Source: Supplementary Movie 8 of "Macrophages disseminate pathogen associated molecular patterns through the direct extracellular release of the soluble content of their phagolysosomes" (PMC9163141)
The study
The authors feed labelled particles to primary mouse macrophages grown from bone marrow and use live imaging to follow the phagolysosomes, the acidic, digestive compartments that hold the engulfed particles, and their contents.

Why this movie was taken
It follows the shape of phagolysosomes over time in living macrophages that have engulfed experimental beads (about 3 µm in this type of assay). Three panels show the same field: brightfield (left), AF647SE (magenta, middle), a stable reference dye attached to the beads, and DQ Green BSA (green, right), a quenched protein on the beads that fluoresces once proteases cut it. The soluble green products are not held on the bead, so they fill the compartment's lumen and show its outline. Green is deliberately saturated so that small, dim features can be seen. The beads also carry the pH dye pHrodoSE, which has no panel here. The matching figure was imaged by confocal microscopy 1 to 3 h after uptake, at 37 °C. Frame interval not known. Scale bar 5 µm.

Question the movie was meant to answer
Do the shape and green content of the phagolysosomes change over time, and if so, how and where?

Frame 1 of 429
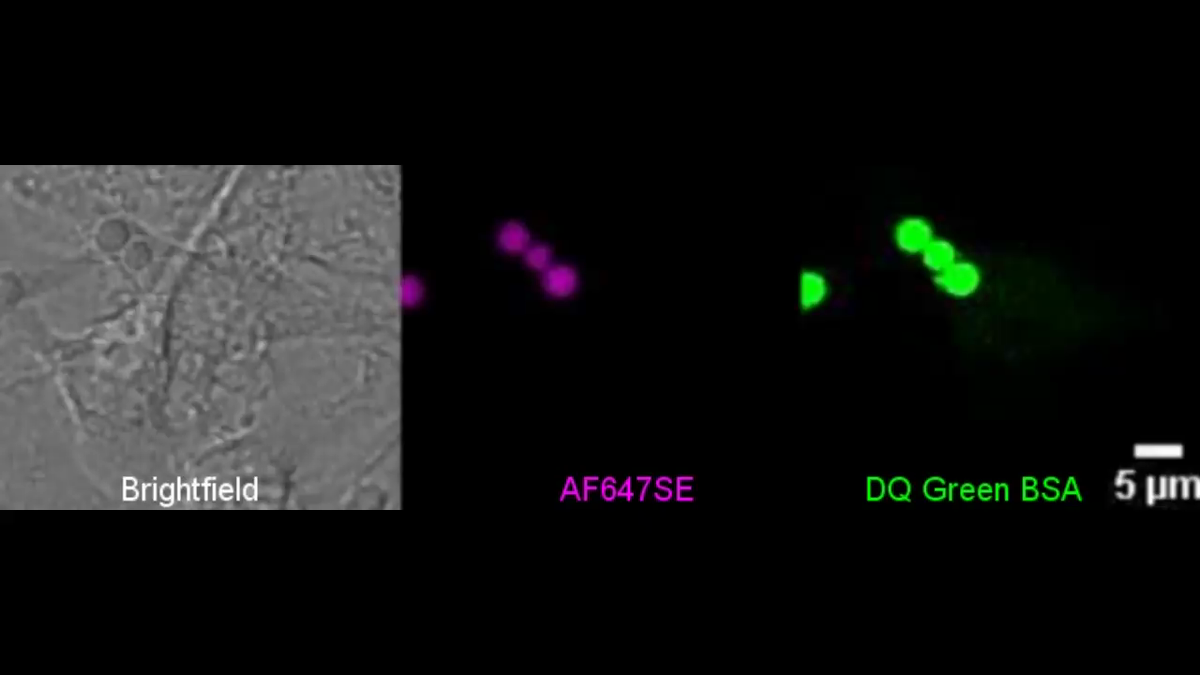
The macrophages here have engulfed beads and are digesting the protein on them inside phagolysosomes. In macrophages generally, a phagosome matures by fusing with endosomes and lysosomes: proton pumps acidify it, and delivered cathepsins cut its cargo. Membrane and soluble products must also leave, and other work shows they do so through tubules and vesicles drawn out by motors along microtubules, and by fission. This movie asks whether the compartment is remodelled this way. AF647SE stays on the bead, whereas cut DQ BSA fragments can move through the lumen, so DQ signal beyond the bead would reveal lumen the bead does not fill.

Three beads lie in a row and a fourth sits at the field edge, all strongly DQ-positive, consistent with proteolysis being under way; saturation hides how far it has gone. The DQ outline mostly follows the AF647SE bead, so the membrane probably fits tightly. The exception is a small DQ-positive bump on the end bead nearest the granular cell body, facing the middle bead, with no AF647SE counterpart. It may be a bud or tubule base, or a separate vesicle pressed alongside. The row could be separate, touching phagolysosomes or a shared one. Faint DQ-channel haze fills the granular cell body and reaches the row, so this cell is probably the beads' host; the haze could be dispersed product or autofluorescence.

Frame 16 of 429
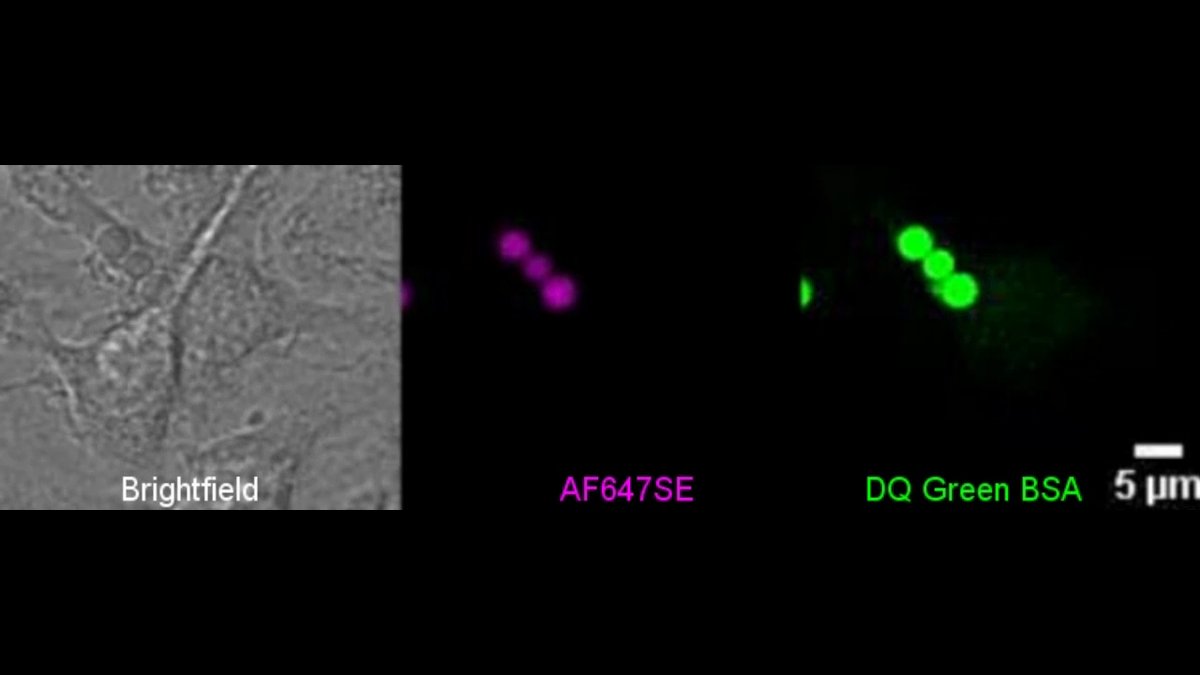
The phagolysosome on the end bead keeps its DQ-positive bump, which travels with the bead on the side facing the middle one and still has no AF647SE counterpart. That persistence favours a lumen-connected bud or a tethered vesicle over one passing by. It becomes fainter and less distinct by the end, perhaps because it is narrowing or losing product, but brightfield shows a focus shift that could also dim it. No tubule or departing vesicle is visible.

The three beads shift together by about 1 µm, keeping their order and spacing, while the edge bead slides out of the field in a different direction, roughly at right angles to the row's shift. Stage drift alone cannot explain this; motor transport or movement of the cells probably contributes. Brightfield now shows the row lying along a narrow cell extension, which may be what lines the beads up, so the alignment need not mean a shared phagolysosome. The DQ haze fills the granular cell body and tapers along this extension, so the beads probably lie in an arm of that cell.

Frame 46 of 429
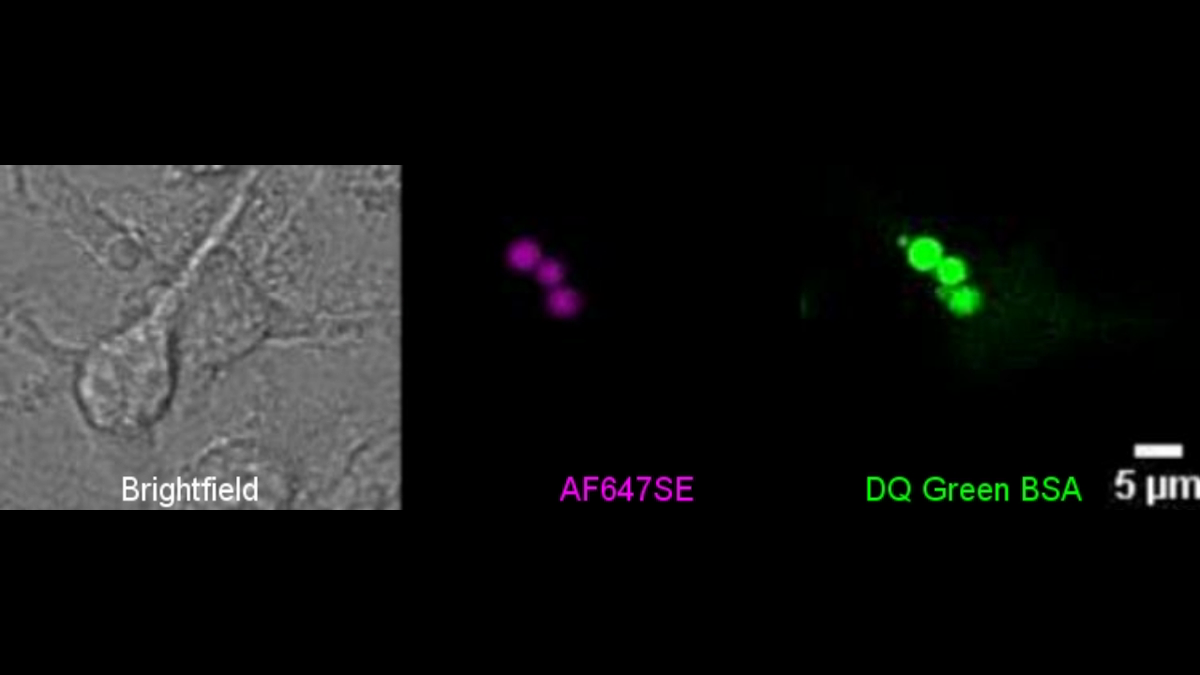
The phagolysosomes are now surrounded by small, changing DQ-positive compartments, suggesting that digestion products are being sorted away from the beads. Beside the end bead, the bump sharpens into a punctum, stretches toward the middle bead, becomes a bright round body, then fades to a faint remnant. My earlier idea that it was narrowing or losing product now looks weak, since it brightened again. These shapes would fit a bud or short tubule being pulled and relaxing, but a tethered vesicle moving through focus could look similar.

By the end, a second punctum sits just beyond the opposite end bead, apparently separated from it and lacking AF647SE. It probably holds soluble cleaved BSA in a vesicle, but no fission was seen, so its parent compartment is unknown.

The bead nearest the granular cell body becomes dimmer and uneven in DQ. Its AF647SE also weakens, so movement out of focus is likelier than emptying. The cell below rounds in outline.

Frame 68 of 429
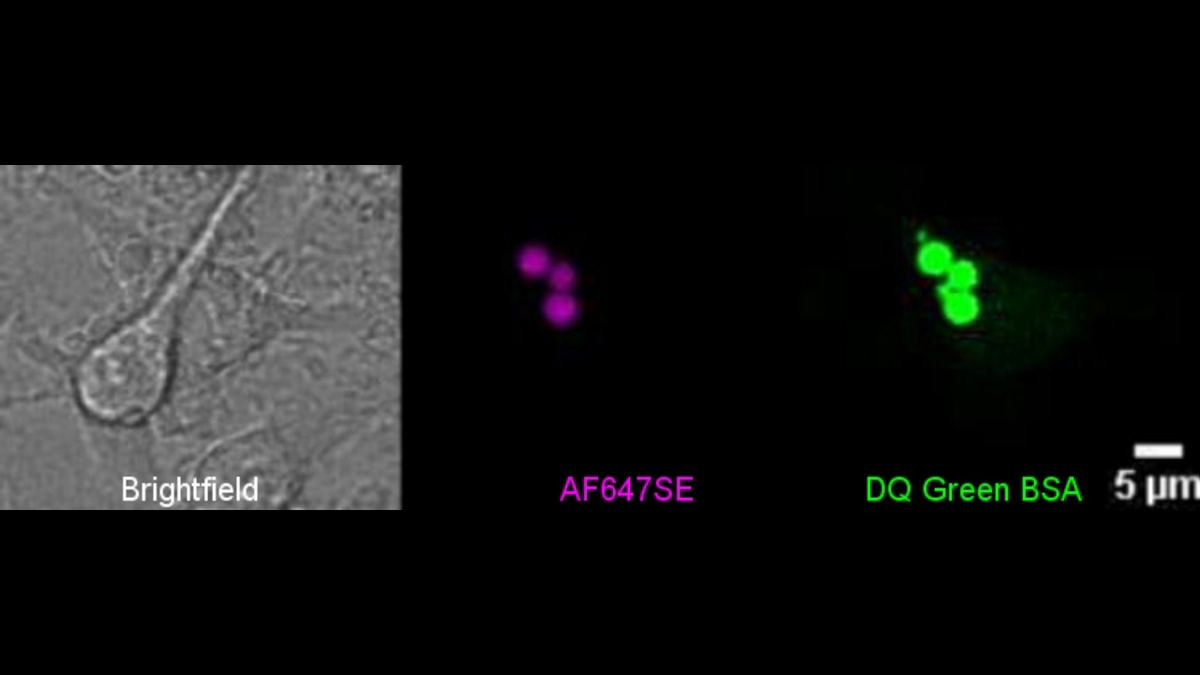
The phagolysosomes keep small DQ-positive compartments close at hand, and both now look more like attached lumen than passing vesicles. The punctum beyond the outer end bead shifts around that bead's edge, comes into contact with it through a faint DQ bridge, then appears as a slightly elongated spot close beside it. My earlier impression that it was separate is therefore weakened: a thin tubule with a swollen tip, probably held by a microtubule motor, would fit, as would a tethered vesicle making brief contact.

At the other end bead, the faint remnant sharpens into a punctum and then merges with the bead's outline, extending toward the middle bead. That bead's DQ and AF647SE both recover, supporting focus rather than emptying as the cause of its dimming.

The row also bends at the middle bead while spacing is kept, so the beads are flexibly linked or crowded together. No vesicle visibly departs.

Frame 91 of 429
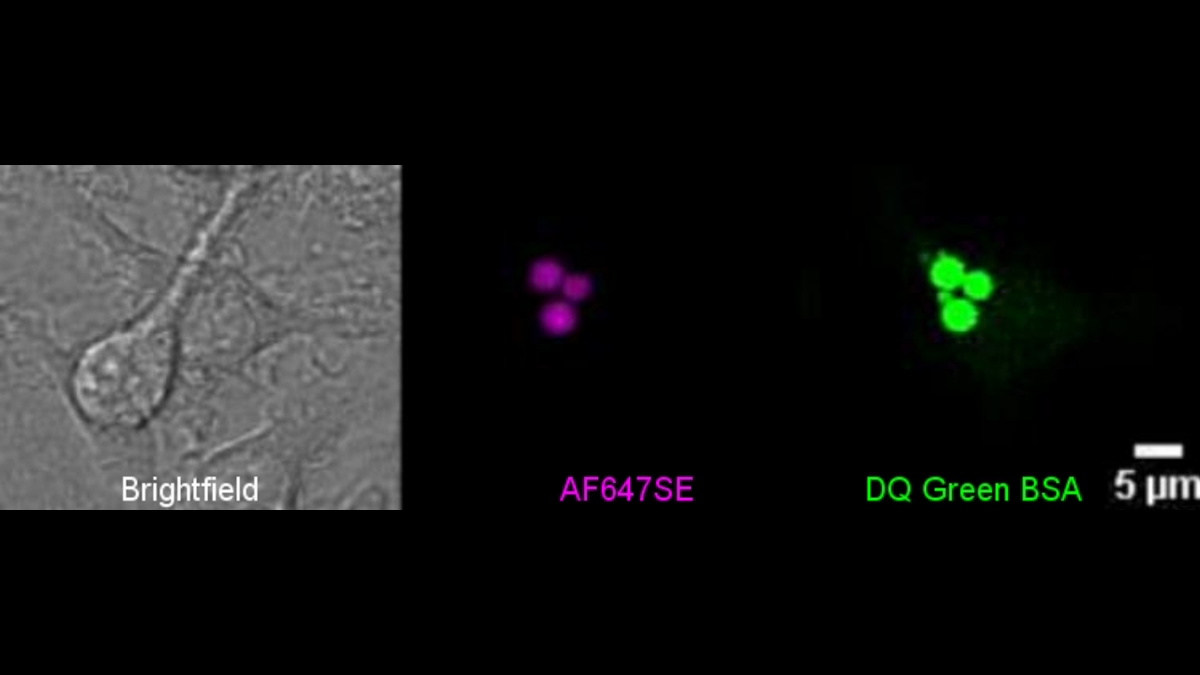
The three phagolysosomes are packing into a tighter cluster while small DQ-positive compartments keep changing at their edges. The outer and middle beads move about 2 µm, the end bead by the granular cell body much less, and the row folds into a triangle at the middle bead. Neighbour spacing holds, so they are probably held together or pulled as a crowded group by motors. The gap at the triangle's centre is dark in DQ even with saturated display, arguing against one roomy shared lumen and for membranes fitting closely around each bead.

As the middle bead swings away, the rounded DQ body stays against the end bead, so it probably belongs to that phagolysosome as a bud or tethered vesicle.

At the outer bead, the punctum stands apart, then a faint tapered extension touches the bead, then two dim spots appear, one against the bead and one just beyond. A tubule extending and breaking would fit, but no fission is visible, and two vesicles shifting through focus could look the same.

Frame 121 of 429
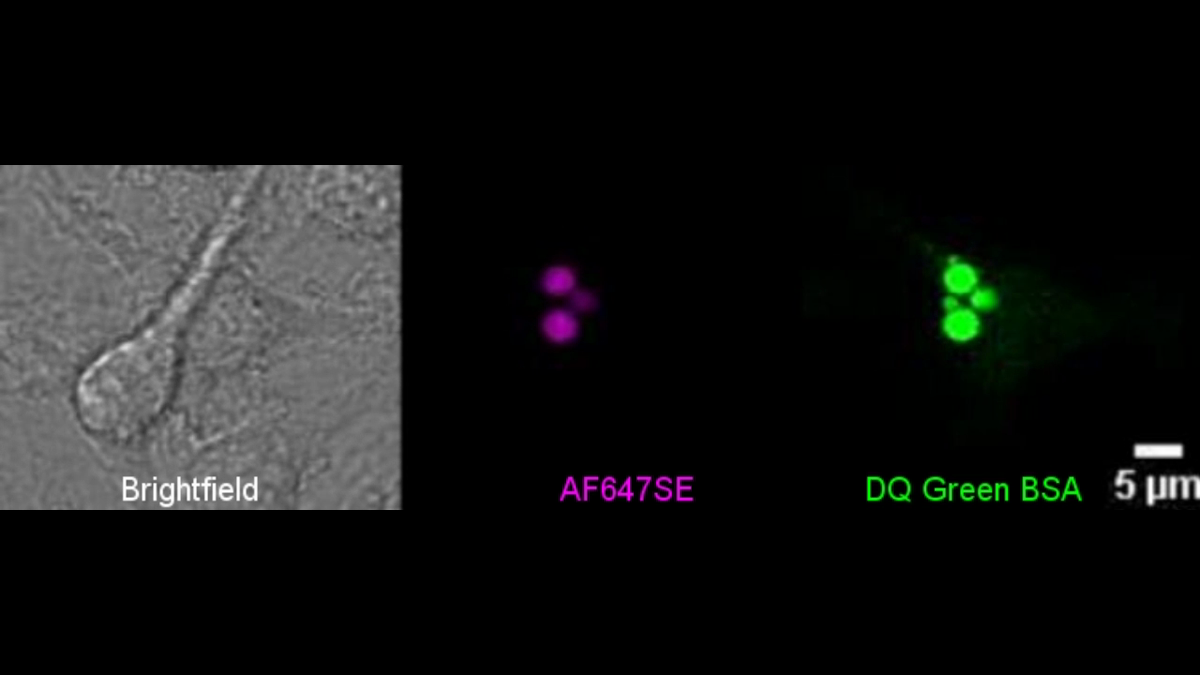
The phagolysosomes keep changing shape through small DQ-positive compartments while the beads stay clustered. On the end bead, the rounded body stretches into a bud continuous with the bead's outline, dims, then becomes round and distinct again in the gap facing the outer bead, never showing AF647SE. This supports a bud or short tubule of lumen holding soluble cleaved BSA. It may be pinching toward a vesicle, but saturated signal still touches the bead, so fission cannot be claimed.

At the outer bead, the near spot merges with the bead as a small peak, then reappears as a clear punctum. The farther, fainter spot ends about 1.5 µm farther away, having moved back and forth along a dim DQ track leading away from the cell body. A vesicle carried on microtubules would fit, though it is near noise and its origin is unseen.

The middle bead loses AF647SE along with DQ sharpness, so it is probably leaving focus. The triangle's centre stays dark, still favouring separate, close-fitting compartments.

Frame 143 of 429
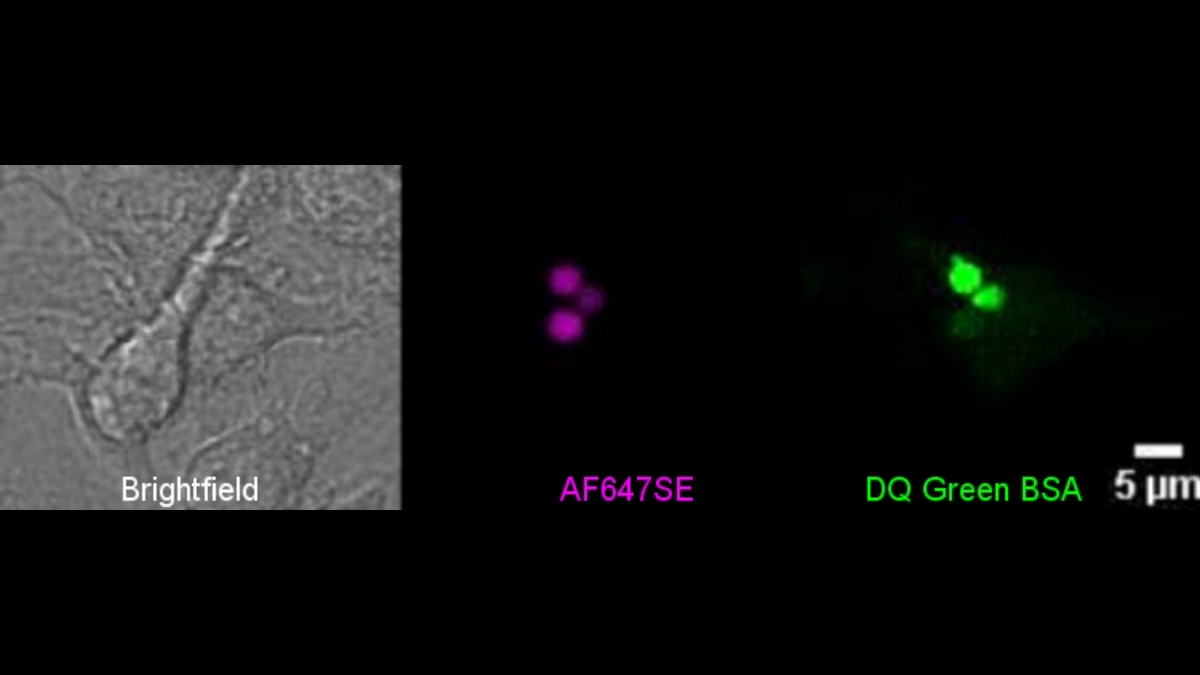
The phagolysosome around the end bead near the granular cell body abruptly loses its soluble digestion products. Its DQ signal is still saturated at frame 128, clearly reduced by 136 and almost gone by 143, only two captured images later, though saturation could hide an earlier start. The bead's AF647SE stays bright, so loss of focus or of the bead cannot explain this, and bleaching is unlikely because its neighbours keep their DQ signal. The rounded bud beside it falls to about half as the bead dims and vanishes with it, supporting a lumen continuous with that phagolysosome: a bleb stands on the compartment just before it empties.

Release to the outside is probable. In companion movies of this study, a membrane-impermeable substrate briefly enters such phagolysosomes, and peptides released from them activate nearby cells. Leakage into the cytosol is an alternative, but cell-body haze stays level through the loss, which gives it no support, although dilution could hide it. The neighbours' retention strongly supports separate lumens.

A bud on the middle bead now faces the gap. On the outer bead, the punctum becomes a short projection pointing away from the cell body, like a bud or tubule.

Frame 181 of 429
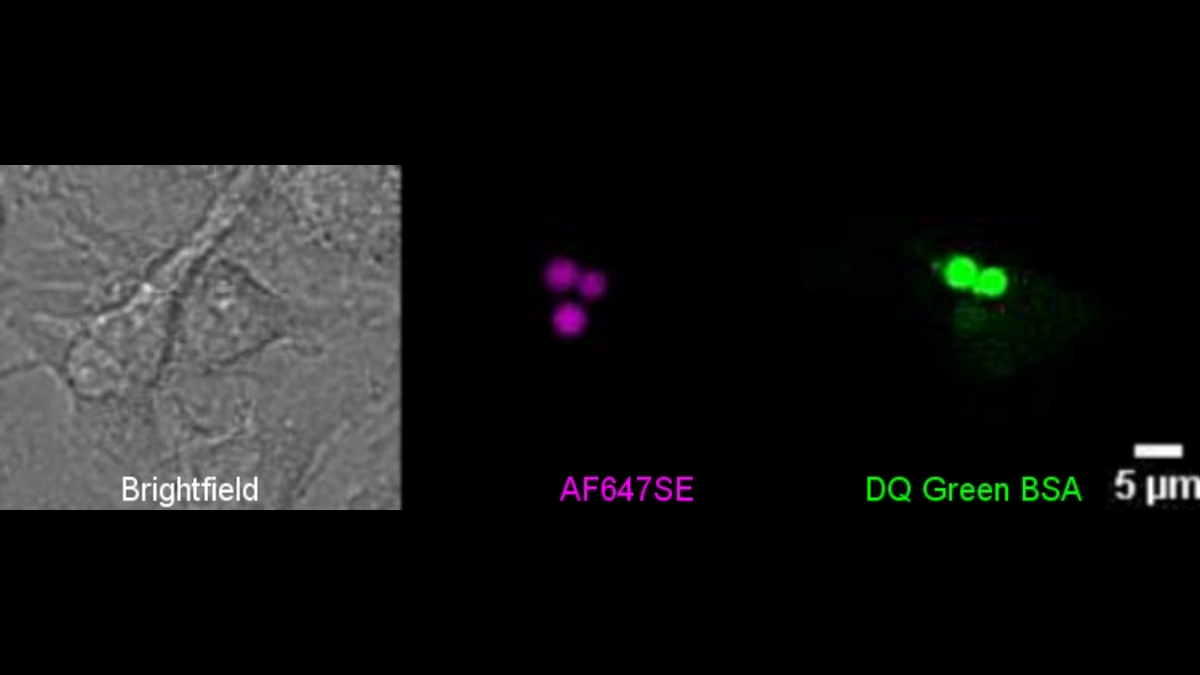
The emptied phagolysosome does not refill. Its bead keeps bright AF647SE but only a faint, bead-sized DQ signal, probably cut BSA still attached to the bead. Its two neighbours keep saturated DQ signal, so soluble products are neither returning to it nor draining visibly from them. The cell-body haze does not build after the loss and is weaker by the end, so product does not visibly collect in the cytosol.

The middle phagolysosome comes back into focus, regaining AF647SE and a round DQ outline, and keeps a bud facing the gap without AF647SE. The bud becomes distinct, stretches toward the outer bead, then shrinks to a small bump between them. It sits across the gap from where the emptied bead's bleb stood, so the two are probably different projections, each belonging to its own phagolysosome.

On the outer bead, the projection thins and fades, then a small punctum appears just off the bead farther round its edge and comes to touch it. A shifting tubule or a vesicle would fit; no fission is visible.

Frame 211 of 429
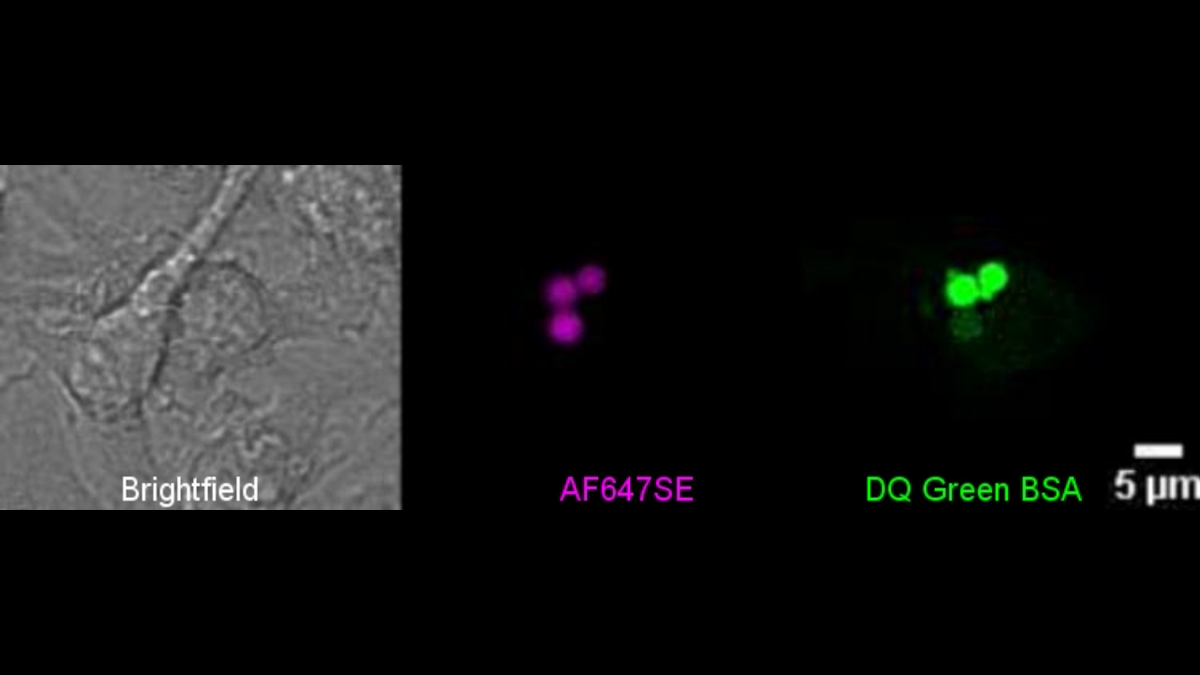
The outer phagolysosome may shed a small DQ-positive vesicle here, although a vesicle that touches and leaves fits as well. Its punctum is joined to the bead by a faint taper at frame 191, but in the next captured image, at 196, it stands about 1.5 µm off across a dark gap, without AF647SE. It then dims and stays apart while the bead moves. Pulling on a tubule until its neck breaks would fit. However, a punctum already stood slightly apart before this contact, and a neck too thin to resolve is also possible. By the end a new bump rises from another part of the same phagolysosome, so budding sites probably recur.

The bud in the gap turns with the middle bead as that bead swings round the outer one, strengthening the case that it is the middle phagolysosome's own lumen.

The outer bead closes by about 1 µm on the emptied bead, which stays dim, so near-contact brings no visible product transfer. The cell body retracts and rounds, and its DQ haze contracts with it, placing that signal inside the cell.

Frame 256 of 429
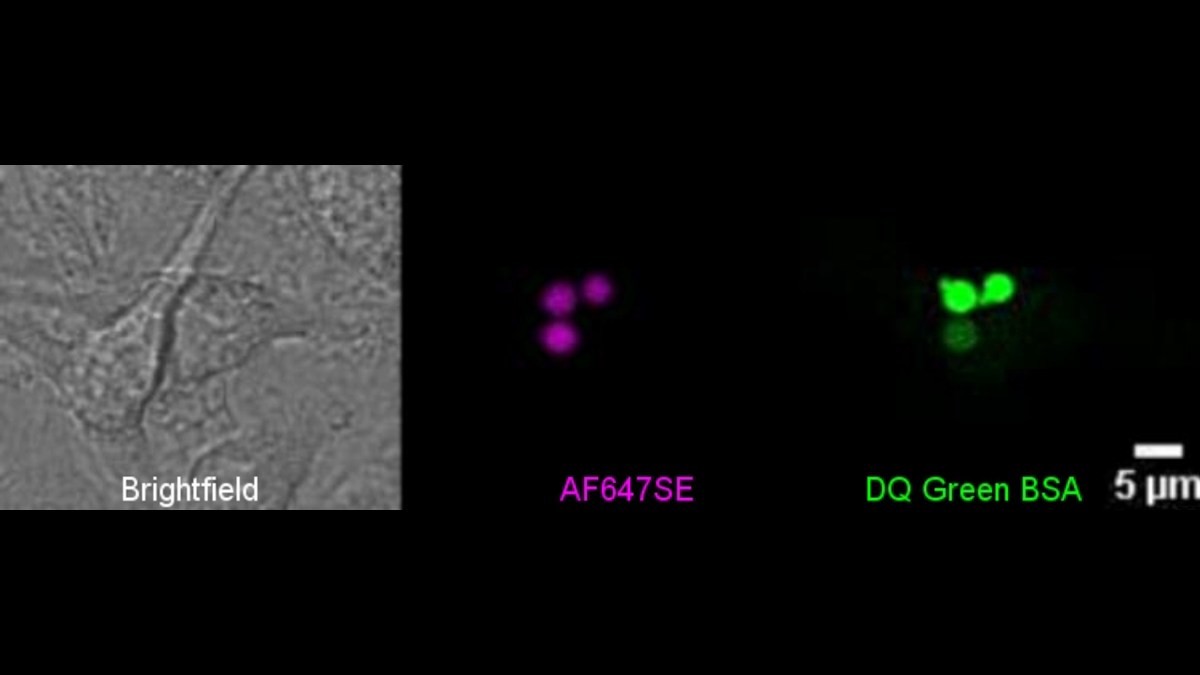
The two filled phagolysosomes keep reshaping their lumens, most clearly where they part. As the middle and outer beads separate by about 1 µm, the middle phagolysosome's bud goes from a rounded body to an irregular projection, then a thin neck reaching toward the outer bead, ending as a taper without AF647SE. Tension on a tethered bud or a motor-drawn tubule would fit. The neck nearly spans the gap, so brief contact or lumen sharing is possible, but saturation prevents judging transfer.

The outer phagolysosome's new bump becomes a small knob, swings around the edge and stays close, like a short tubule with a swollen tip. The separate punctum stays about 2.5 µm off, sharpens and then vanishes by 256, supporting a separate carrier; it may have left focus.

The emptied bead's DQ signal rises by nearly half but stays far below its neighbours', perhaps through continued cleavage of bead-bound BSA or focus. Cell-body haze keeps fading, as it has from early in the movie, so the lost product is not accumulating there.

